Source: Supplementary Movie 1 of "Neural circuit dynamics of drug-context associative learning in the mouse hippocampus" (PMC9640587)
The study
The authors image calcium activity in hippocampal area CA1 of freely moving mice with a head-mounted one-photon miscroscope (miniscope) looking through an implanted GRIN lens, over days of conditioned place preference, and ask how neurons represent contexts paired with drug, saline or natural reward.

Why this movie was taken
It is a check of image processing, using a raw clip from one example mouse (session and treatment not stated). Ai94;Camk2a-tTA;Camk2a-Cre mice express the calcium sensor GCaMP6s in CA1 pyramidal neurons; it is brighter when calcium rises. Greyscale. Left panel, labelled "Raw video (2x)": the video before correction; "2x" is not explained and may mean playback speed. Right panel, labelled "Motion corrected": the same clip after correction with the NoRMCorre package. Images were acquired at about 30 frames per second and down-sampled by a factor of 2 (whether in space or time is not stated). No clock or scale bar; the miniscope's full field is about 700 × 450 µm.

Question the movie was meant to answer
How does the image, including its position and the cell signals, compare between the raw and motion-corrected versions over time?

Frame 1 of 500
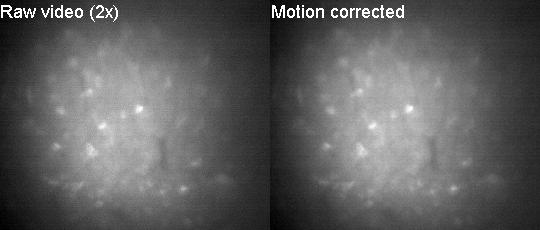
CA1 pyramidal neurons sit packed in a thin sheet of cell bodies, and here each carries GCaMP6s, which brightens when calcium binds it. When a pyramidal cell fires, particularly in a burst, voltage-gated channels let calcium into the soma; pumps and buffers then clear it, and the slow sensor stretches a brief burst into a glow lasting around a second or more. In other hippocampal recordings only a small fraction of CA1 cells is active at any moment, and which ones depends on where the animal is and what that place has come to mean. That sparse code is what the study reads out.

This frame fits sparse activity: roughly a dozen somata stand out, two of them strongly, against a diffuse haze that is probably summed fluorescence from out-of-focus cells and neuropil. One frame cannot separate a cell in mid-transient from one with high resting fluorescence. The dark streak beside the active group is probably a blood vessel, whose haemoglobin absorbs light, and it makes a landmark independent of firing.

Because the mouse moves freely, its brain can shift under the lens, and a displaced soma could mimic a calcium change. Raw and corrected versions show the same cells in nearly the same places, so little displacement is evident yet.

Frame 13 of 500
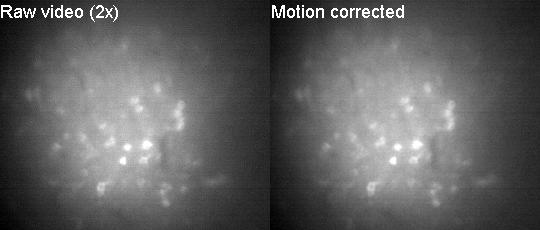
The active ensemble in CA1 is turning over: one set of pyramidal cells is clearing its calcium while another fires. The two brightest somata of the opening frame dim gradually, so at least part of their glow was a decaying transient rather than resting fluorescence. Meanwhile a group of four cells beside the vessel lights up, not all at once but staggered over several frames, followed by a row of somata just beyond it. Each new cell rises within a few frames while the older ones fade over many, as expected when calcium enters quickly and leaves GCaMP6s slowly. One late riser appears as a ring, probably because the sensor is largely excluded from its nucleus.

The vessel and the persisting cells keep their positions, and both versions show the same changes, so displacement cannot explain them. The staggered recruitment could reflect place-related firing as the mouse moves, or a brief population burst; without behaviour or electrical recordings these cannot be distinguished.

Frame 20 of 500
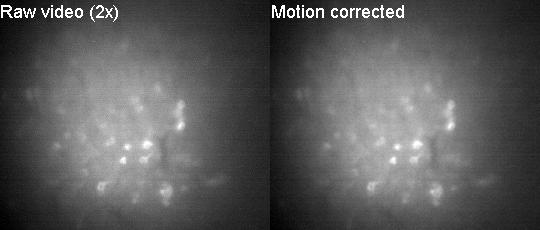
Much of the recently recruited CA1 ensemble is holding its calcium while older cells finish clearing and a few neighbours are still loading it. The pair of opening-frame somata keeps fading almost into the haze. The four-cell group beside the vessel looks slightly dimmer, but the haze around it falls too, by about 7 to 8%, so its cells stand about as far above background as before and have probably not yet begun to clear. The falling glow perhaps reflects waning neuropil and out-of-focus activity.

Against this decline, the end cell of the row nearest the vessel brightens within about two frames and then holds, while the far end of its row dims. Slightly later, a soma at the lower edge of the field fills in progressively as a rounded, ring-like profile. Adjacent cells changing in opposite directions points to cell-by-cell firing rather than a change in illumination or focus. A blurred patch also appears across the vessel, probably a deeper cell or neuropil.

Somata and vessel stay aligned in both versions, so correction has little displacement to remove here.

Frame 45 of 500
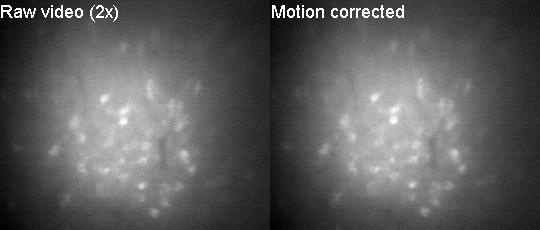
CA1 has moved from a few strongly active pyramidal cells to a broader, mostly weaker ensemble. The four-cell group and the row beyond the vessel clear calcium gradually over the whole interval. One group member next to the vessel strengthens midway as its partners fade, probably because it fired again before clearing.

Recruitment starts slowly, with a soma at the lower edge and one beside the row, then a cell on the opposite side of the field. It then accelerates, and by the end many cells glow around the vessel and toward the margins. Last, a tight upper-central cluster and a nearby soma go from faint to bright within about four frames.

This may be a new place-related ensemble or a loosely synchronous population event. A small focal shift, which in-plane correction cannot remove, could add dim cells, but the staggered onsets and persisting vessel favour firing. Raw and corrected somata differ by far less than a cell width.

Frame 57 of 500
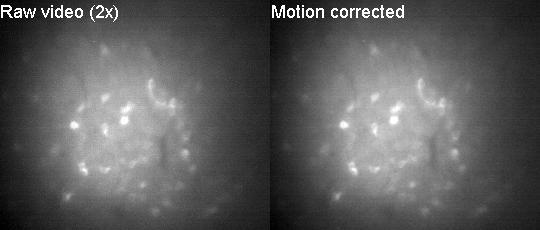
CA1's broad, weak ensemble is narrowing to fewer, stronger pyramidal cells. The lower of the clustered somata loads calcium further, then holds. A soma at the edge opposite the vessel goes from faint to bright within about four frames, first as a ring and then filled, and a cell between it and the cluster follows almost at once. A closely packed pair below also strengthens, with a more peripheral soma later. The dim cells around the vessel and lower margin meanwhile fade, so the broad recruitment was brief.

Near the upper end of the vessel, a blurred patch becomes a thin, curved strand reaching a small cluster of somata, and a fainter beaded line later emerges where the four-cell group faded. These may be calcium-filled dendrites or axons. However, sharper strands appearing as many dim somata vanish together also fit a small focal shift, which now deserves more weight. In-plane drift remains well under a cell width in both versions.

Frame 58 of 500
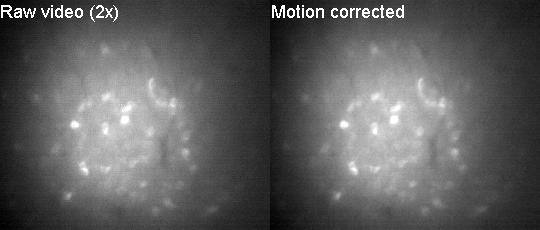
CA1's strongly active pyramidal cells keep their calcium through this single-frame step, but fluorescence jumps around them. The haze rises by about 2 to 3%, at the rim as well as the centre, the largest one-frame rise so far. A rounded soma beside the vessel, on the side of the bright cluster, goes from nearly invisible to distinct, while a soma at the upper edge of the ensemble brightens and weak somata at the lower margin barely emerge.

Earlier cells took about two to four frames to rise, so a complete rise in one step is unusual for a calcium transient and fits a small shift in focal plane as the brain moves under the lens. Yet the fine processes do not lose focus together: the lower limb of the curved strand softens slightly, its upper limb sharpens slightly, and the beaded line hardly changes. Near-simultaneous firing, including cells out of focus, is therefore about as likely. Cells that are loading calcium should keep climbing, whereas newly exposed ones should go straight to a plateau. Bright somata shift only slightly sideways, and correction cannot undo a change in depth.

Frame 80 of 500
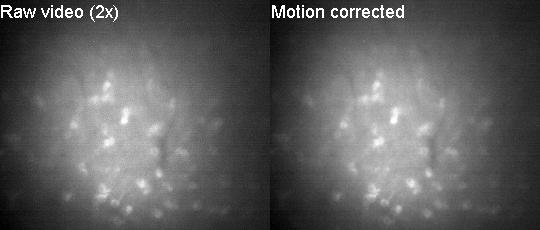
CA1 is handing activity from one set of pyramidal cells to another, with recruitment now concentrated toward the lower margin. A soma at the upper edge of the ensemble loads calcium within about three frames, then clears it gradually as a cell just above it rises. The soma opposite the vessel, the packed pair below it and the curved strand also fade, while a central soma, a patch beside the vessel and finally several lower cells, some ring-like, come up in sequence. In the upper-central cluster, the lower soma stays bright as its partner directly above strengthens.

The cells that appeared in the last step now divide. The upper-edge soma and a lower-margin one kept climbing for two or more frames, as calcium loading should, whereas the vessel-side soma went straight to a plateau, which still fits a focal shift. The strand stayed sharp for several frames, then faded slowly like a calcium transient.

Late in the interval a single frame smears every soma obliquely, probably from a fast head movement, and correction cannot sharpen it. The newest cells emerge around it, but two began rising beforehand and all climb over several frames, so firing explains them better than refocusing.

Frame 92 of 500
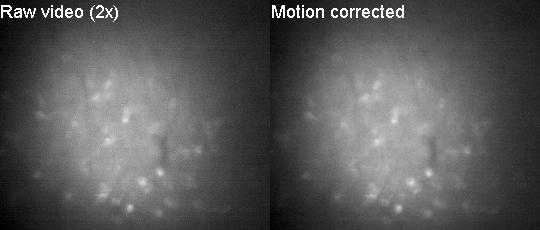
CA1's central pyramidal cells are now mostly clearing calcium, while sparse recruitment moves to the periphery. The upper-edge cells, the clustered pair, the central soma and the patch beside the vessel dim over most of the dozen frames, a slow decline that fits calcium removal and GCaMP6s unbinding without enough new firing to replace the loss. Several lower-margin cells, including the ring-like ones, fade too, but two somata near the vessel's lower end and one at the lower margin stay bright, probably through continued firing or later onset.

Against this decline, a soma at the outer edge opposite the vessel emerges midway, a fainter one below it follows, and the outer cell of the row beyond the vessel brightens last.

The haze falls by about 6%, at the centre and margin alike, which could be waning summed activity or slightly dimmer excitation. Neither explains central somata losing a third or more of their contrast while the soma at the vessel's tip gains. In the second half the raw somata also jump sideways by up to about two-fifths of a soma width, the largest displacement so far. Correction brings them back, and the same cells fade in both versions, so sideways motion does not account for the fading.

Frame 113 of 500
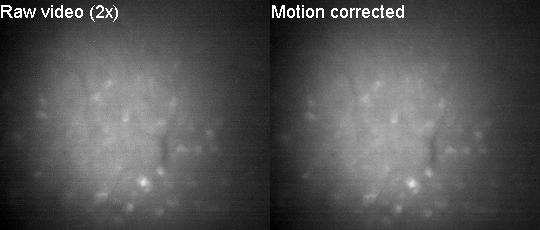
One CA1 pyramidal cell near the vessel's lower end fires again while most of the earlier ensemble keeps clearing calcium. Its soma dims slightly at first, then brightens over several frames in the second half and stays the strongest cell in view. A rise from a still-elevated baseline probably reflects a new burst adding calcium before the previous load was cleared. The soma at the vessel's tip, bright alongside it before, dims steadily, as do the clustered pair, the central soma and most lower-margin cells, so nearby neurons are again following separate time courses.

Beyond the vessel, a soma outside the row brightens early, holds, then begins to fade. The row's outer cell weakens while its inner member, nearest the vessel, becomes clearer late, another small handover.

The vessel stays distinct and the refiring soma changes without its neighbours, so focal drift alone is a poor explanation, although it may soften the central cells. The raw version stays displaced by about a fifth of a soma width and jitters from frame to frame, so the brain is probably moving under the lens; correction removes this, and the same refiring remains.

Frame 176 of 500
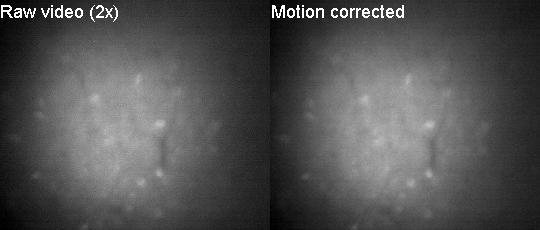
CA1 is running through a sequence of small ensembles, and several pyramidal cells fire again soon after clearing their calcium. The row beyond the vessel and the lower soma of the clustered pair fade first, while the soma at the vessel's lower tip, which had been dimming, brightens again. In the sparsest stretch so far, with about a third as many active sites as around frame 45, the neighbouring refiring soma rallies modestly, the lower clustered soma returns briefly, and an upper soma lights up. That cell strengthens, with a short curved tail that may be a proximal dendrite, as a ring-like soma near the vessel's upper branch and one toward the lower margin join it, then fade.

Finally, the patch at the vessel's upper end becomes a bright soma, and the lower of the two upper-edge cells and a central patch brighten too, while the refiring soma dims. Return at the same sites suggests repeated bursts in the same neurons, perhaps as the mouse revisits a place, though its behaviour is unseen. The raw somata stay jittery and displaced by up to about two-fifths of a soma width, settling only near the end, yet the same cells rise and fall after correction, so sideways motion is not producing these signals.

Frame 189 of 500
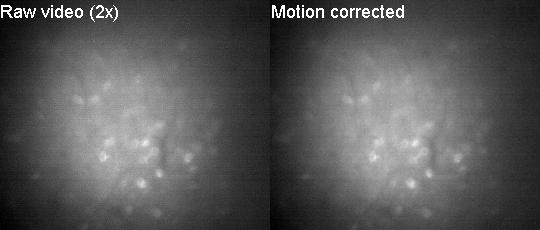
CA1 shifts from recruiting pyramidal cells one after another to bringing several up almost together. The central patch brightens first, then the upper of the two upper-edge cells and a ring-like soma beside the vessel. A soma just above that ring loads calcium over about three frames and stays bright, while the cell at the vessel's upper end and the lone upper soma fade gradually.

In the last two frames recruitment jumps: a ring-like soma below the central patch, several closely packed cells beside the vessel, a soma beyond it and one next to the upper-edge pair all emerge, while the refiring soma continues a steady climb.

Such near-coincident onsets suggest a shared input driving a population burst. In other recordings, CA1 cells fire together during sharp-wave ripples at rest, but voltage imaging in mice exploring a new place also found synchronous CA1 ensembles during both running and immobility, outside contralateral ripples (PMC12517686); nothing here separates these. A focal shift could reveal some cells, yet the soma at the vessel's lower tip keeps its sharpness. Both versions show the same burst, so sideways motion does not explain it.

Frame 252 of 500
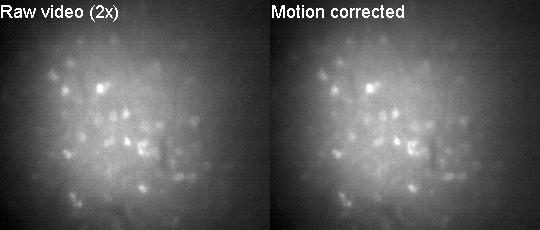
CA1 passes from one population burst, through a sparser relay, into a broader new ensemble. The ring-like soma below the central patch strengthens, then clears its calcium, while a soma at the upper edge rises and is briefly joined by a close neighbour. The central patch then loads strongly as cells along the vessel brighten, and fades slowly while the upper member of the upper-edge pair and a soma beside the vessel take over. A soma beyond the vessel's lower tip follows, along with a thin forked process near the lower margin, possibly a dendrite.

Recruitment accelerates in the last dozen frames: somata brighten at the margins, in the centre and beside the vessel. The brightest lies about one soma width from that upper-edge cell, which is now dimmer, at a site with no earlier signal, so it is probably a different neuron rather than a refiring one.

This scattered recruitment fits a shared input or a new place-related ensemble. A fine dark line, probably a small vessel, is clearer mid-interval than at the end, so focus may contribute. Early on, the raw somata jump by about a third of a soma width for five frames; correction removes this, and the relay is the same in both versions.

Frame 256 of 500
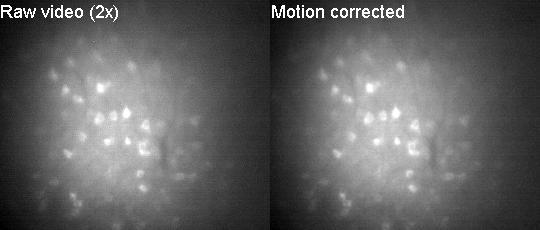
CA1's population burst is still building, as pyramidal cells load calcium within a few frames of one another. The teardrop-shaped soma at the end of the central row and a ring-like soma near the vessel's upper end strengthen first and hold. The row's opposite member then rises steadily, with one cell below it, one beside the brightest soma's outer neighbour, a ring-like soma toward the lower margin and a faint one near the upper edge. Their graded climb over two to four frames fits GCaMP6s following new firing, and the tight timing again suggests shared excitatory input or brief disinhibition, neither visible here.

Not every cell joins: the brightest soma holds, a central soma dims slightly and the row beyond the vessel weakens. Fine dark lines, probably small vessels, sharpen as the forked process softens, so a focal shift may exaggerate the contrast. It does not easily explain the staggered rises, and both versions show the same recruitment.

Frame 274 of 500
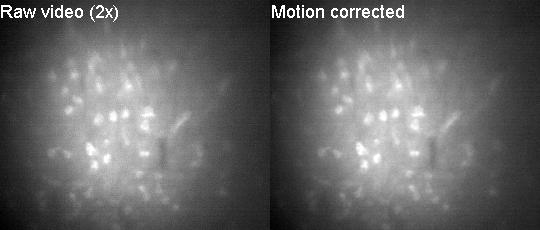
CA1's burst keeps widening, to the largest ensemble yet, as new local groups of pyramidal cells join faster than the first ones drop out. The brightest upper soma and the teardrop cell clear calcium gradually, and the row beyond the vessel fades, while the ring-like cell beside the vessel narrows to a compact bright spot and holds before weakening. Below the central cells, a barely visible soma becomes one of the strongest within about three frames, and two close neighbours follow several frames later, so adjacent cells fire at separate times.

Near the vessel's upper end, a soma with a crosswise extension brightens late, and the ring-like cell just below, which had dimmed, rises again, probably from renewed firing. Almost simultaneously a straight strand lights up across the vessel, with a fainter line beyond; this may be a dendrite filled with calcium by back-propagating spikes or local input, but its parent cell cannot be identified.

Short streaks at the upper edge suggest a focal shift could contribute, though the vessel stays distinct. Both versions show the same recruitment.

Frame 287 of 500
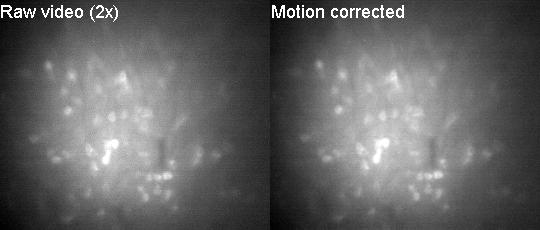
The CA1 burst is breaking up into local groups as many pyramidal cells clear calcium and a few neighbours load it. The central row, the two somata near the vessel's upper end and the strand across the vessel fade gradually, as expected if each was filled by a calcium transient.

Against this, an elongated upper soma brightens within about two frames, then slowly dims. In the lower-central trio, the first strong cell weakens while the neighbour nearer the vessel strengthens. A soma just above that neighbour loads within about three frames, and the gap between them then fills, probably with a third cell, though a proximal dendrite or overlapping blur is possible. At the vessel's lower tip, one soma, then its neighbour and finally a third form a bright row, while weaker cells emerge beyond the vessel.

Such staggered onsets suggest sequential recruitment, though the shared drive is unseen. Raw somata drift slightly sideways, and correction largely removes this, yet the calcium changes remain.

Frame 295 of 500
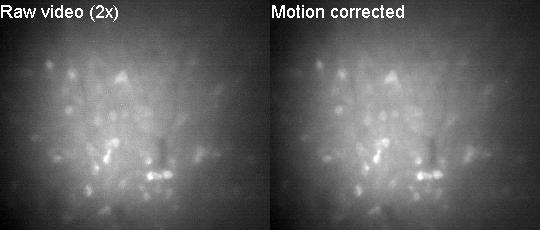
CA1 activity is concentrating at the vessel's lower tip while much of the surrounding ensemble clears calcium. The row's end cell farthest along from the vessel rises to rival the strongest in view within about three frames, then largely holds. A soma just above it, beside the vessel, emerges next and stays distinct. These closely spaced onsets suggest local sequential recruitment, though neighbouring CA1 cells need not share inputs. Farther out, a lower-margin soma strengthens and an elongated profile below it appears later.

Meanwhile the central row, the cells just below the vessel-tip row and two of the lower-central somata, the first to fire and the one nearest the vessel, fade gradually, as expected when removal outpaces new calcium entry. The strong soma between those two barely loses contrast against the haze, so it probably keeps firing. As the group dims, its bright bridge thins to a neck narrower than a soma, so my earlier preference for a third cell there now looks weaker than a process or overlapping blur.

The haze also falls slightly, and a small focal shift may alter some outlines, but neighbours changing in opposite directions favour firing. Both versions show the same changes.

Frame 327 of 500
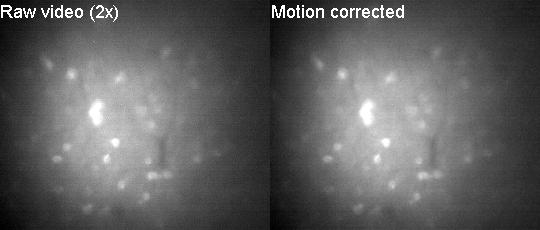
CA1 hands activity from the vessel-tip row to scattered pyramidal cells, then recruits a compact upper-central group very strongly. The row clears calcium over many frames, while a soma opposite the vessel and one at the vessel's upper end load quickly, then decay slowly. The trio's member nearest the vessel dims, then brightens again within about five frames and stays strong, suggesting renewed firing. As its bridge vanishes, the two remaining somata separate cleanly, further favouring a process or blur over a third cell. A lower soma joins later, and the row's end cell farthest from the vessel partly recovers.

In the last five frames or so, the upper-central site goes from faint to the brightest in view. Its lobed shape, larger than neighbouring somata, suggests at least two adjacent cells bursting together, though glare from one intense cell could merge with a neighbour. The signal looks saturated, so its true amplitude is hidden. Other somata stay comparatively stable and both versions match, so neither brighter illumination nor sideways motion explains this local surge.

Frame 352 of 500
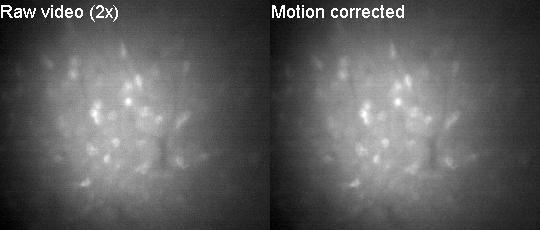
The upper-central CA1 group slowly clears its calcium as activity spreads to scattered pyramidal cells nearby. Its saturated glow holds for about eight frames, then shrinks into a rounded upper lobe and an elongated lower one, strengthening the case for two adjacent cells bursting together rather than glare from one.

During that plateau, a slender upper soma with a tapering tail, a soma beside the bright pair and another toward the vessel's upper end load within about four frames. The lower trio soma strengthens as well and holds before fading late with its partner, while the vessel-tip row declines throughout. The slender soma's neighbour follows, then an oblique strand across the vessel and a profile at the lower margin. The strand lies at the same place and angle as the one seen around frame 272, so it is probably the same process filling again rather than a new cell. Last, a compact soma just below the slender pair appears within about four frames.

Staggered onsets favour sequential firing under changing input. However, several newcomers are elongated and fine streaks emerge as lower-margin somata disappear, so a focal shift may be exposing obliquely oriented cells or proximal dendrites. Both versions match, making sideways motion an inadequate explanation.

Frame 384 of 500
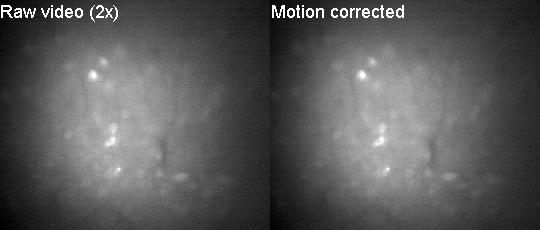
CA1's scattered ensemble clears its calcium into a relative lull, then a few pyramidal cells fire strongly. Over roughly the first half, the upper-central pair, the slender upper somata and most lower cells fade together. The exception is a soma beyond the vessel's lower tip, which brightens early, holds, then dims; it occupies the same site as a cell that fired around frame 240, so the same neuron is probably active again.

From that lull, a site close to the trio soma nearest the vessel surges over about eight frames, joined within about five by a rounded soma directly above. It lies about half a soma width from both the trio soma and the older central soma, so it cannot be assigned to either and could be another cell; its side extension could be a proximal dendrite. An upper-edge soma rises next, then a compact spot below the surging pair and, almost together with it, a second upper-edge soma that goes from faint to the brightest in view within about five frames.

The shared fade could mean reduced excitatory drive or stronger inhibition, neither visible here. Fine dark lines and a faint strand below the fading pair emerge meanwhile, so a focal shift may exaggerate it. Both versions show the same sequence, so sideways motion cannot account for it.

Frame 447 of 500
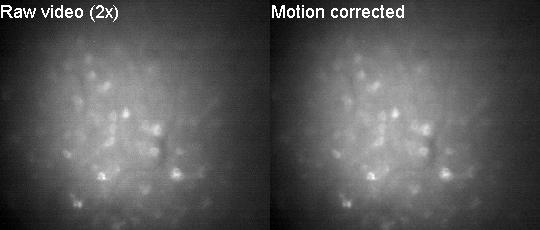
CA1 passes activity in a relay from the trio region to cells beside the vessel, then to scattered neighbours toward the lower margin. As the trio site and its partner dim, two somata opposite the vessel light up with tapering tails, probably proximal dendrites, then clear slowly. Two vessel-side cells load next. The lower one fades almost completely, and a separate ring-like soma nearly a cell width away then lights up, while the upper rises a second time, suggesting renewed firing. A short beaded row and several lower-margin cells join briefly. The teardrop cell of the central row then fires again, as does the soma beyond the vessel's lower tip. Last, a bright soma appears next to the faded beaded row, with another farther out, while the trio region faintly returns.

The upper-edge soma that had just surged declines over the whole interval, with a partial rally midway, so continued firing probably slows its decay. Streaks beyond the vessel and the tailed profiles leave room for a focal shift, but neighbours with opposite time courses favour firing. The raw somata jump by up to a third of a soma width around frame 422; correction removes this, and the relay is unchanged.

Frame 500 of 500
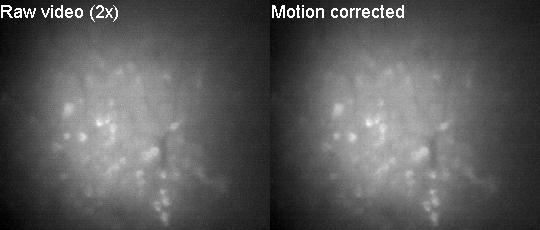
CA1 dips into another brief lull, then recruits a new ensemble that is still changing when the clip ends. Over roughly the first third, the vessel-side cells and most lower-margin somata clear calcium together, while a soma beyond the vessel's lower tip declines more slowly. A compact lower cell, then the middle cell of the central row and one farther from the vessel brighten. An elongated profile beside the vessel leads its rounded, ring-like neighbour, the same cell that lit up near the end of the last interval, which becomes the brightest soma before dimming.

Finally, a tight central pair and a larger, blurred outer soma emerge, while a site below the vessel's lower tip builds into a column of several cells. Reduced excitation followed by new input could explain this lull and recovery, but that drive is unseen.

Oblique strands sharpen late, so focal drift may contribute. Apart from a brief jump of about a quarter of a soma width around frame 480, which correction removes, positions are nearly identical in both versions: sideways motion is minor here, and the calcium turnover survives correction.

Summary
CA1 pyramidal cells fire, calcium enters their somata, and GCaMP6s brightens within a few frames. As calcium is cleared, the glow fades more slowly, typically reaching half in about 17 frames, against about six for the rise. In this clip, a sparse ensemble kept changing membership. The two brightest opening somata faded by frame 20, and a broad, weak ensemble around frame 45 narrowed to fewer, stronger cells by 57. Activity was sparsest around 113–180, ended by an almost coincident rise at 187–189. A wider burst built from about 243 to its peak near 274, the largest ensemble of the clip. Activity then moved to the lower-central trio and the vessel-tip row by 295, and to an intense upper-central site at 323–330. Shallower lulls around 376–384 and 457–463 were each followed by new recruitment, still under way at the end. Several sites lit up repeatedly: the cell beyond the vessel's lower tip around 238, 364 and 426, the teardrop cell around 252 and 420, and the strand across the vessel around 270 and 341, probably the same structures active again. Behaviour is unseen, so place, drug context and rest cannot be assigned. Because the down-sampling is unspecified, frames cannot be converted securely to seconds.

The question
The movie answers this well for sideways motion. Raw and corrected images differ by less than an eighth of a soma width in about three quarters of frames. The largest offsets, up to about two-fifths of a soma width, come at frames 86–164, where the raw image stays displaced and jittery, with brief jumps at 191–195, 282–293, around 422 and around 480. Correction removes most of this, yet signals measured at the same 222 sites barely change: raw and corrected time courses correlate with a median of 0.98. Sideways displacement therefore does not produce the main calcium signals here. The shifts are small, so the clip does not test how correction handles large ones. Correction also cannot repair the single smeared frame at 77, nor show freedom from depth changes: at 57–58 the haze brightens in one step and a soma appears fully formed, identically in both versions.

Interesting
Neighbouring cells often activate close together: the vessel-tip row (275–290) and final column (494–500). They may share input, but overlapping one-photon fluorescence could mimic this, and high-resolution two-photon work found no similarity of place fields among neighbouring CA1 cells (PMC12933062). Confidence in shared input is low. Distance-dependent correlations against shuffled controls after demixing would test it.

The sparsest activity falls within the longest period of image jitter, and the widest burst comes when the image is steadier. If jitter reflects the mouse moving, its CA1 cells may fire less during movement; in other mice, most CA1 cells fired less during locomotion than immobility (PMC12517686). This is one episode, and across the clip the relation is weak, so confidence is low. Simultaneous tracking and field recordings would separate movement, ripples and place-related firing.

Abrupt one-frame rises in the whole-field glow outnumber abrupt falls, and the largest are at 57–58, 253–254, 255–256 and 44–45, when new cells are being recruited. Fast rise and slow fall is what synchronous calcium entry would give, whereas focal shifts should brighten and dim about equally. I moderately favour firing for most steps, but the one-step soma at 58 still fits a focal shift. A calcium-independent red label imaged alongside would distinguish them.

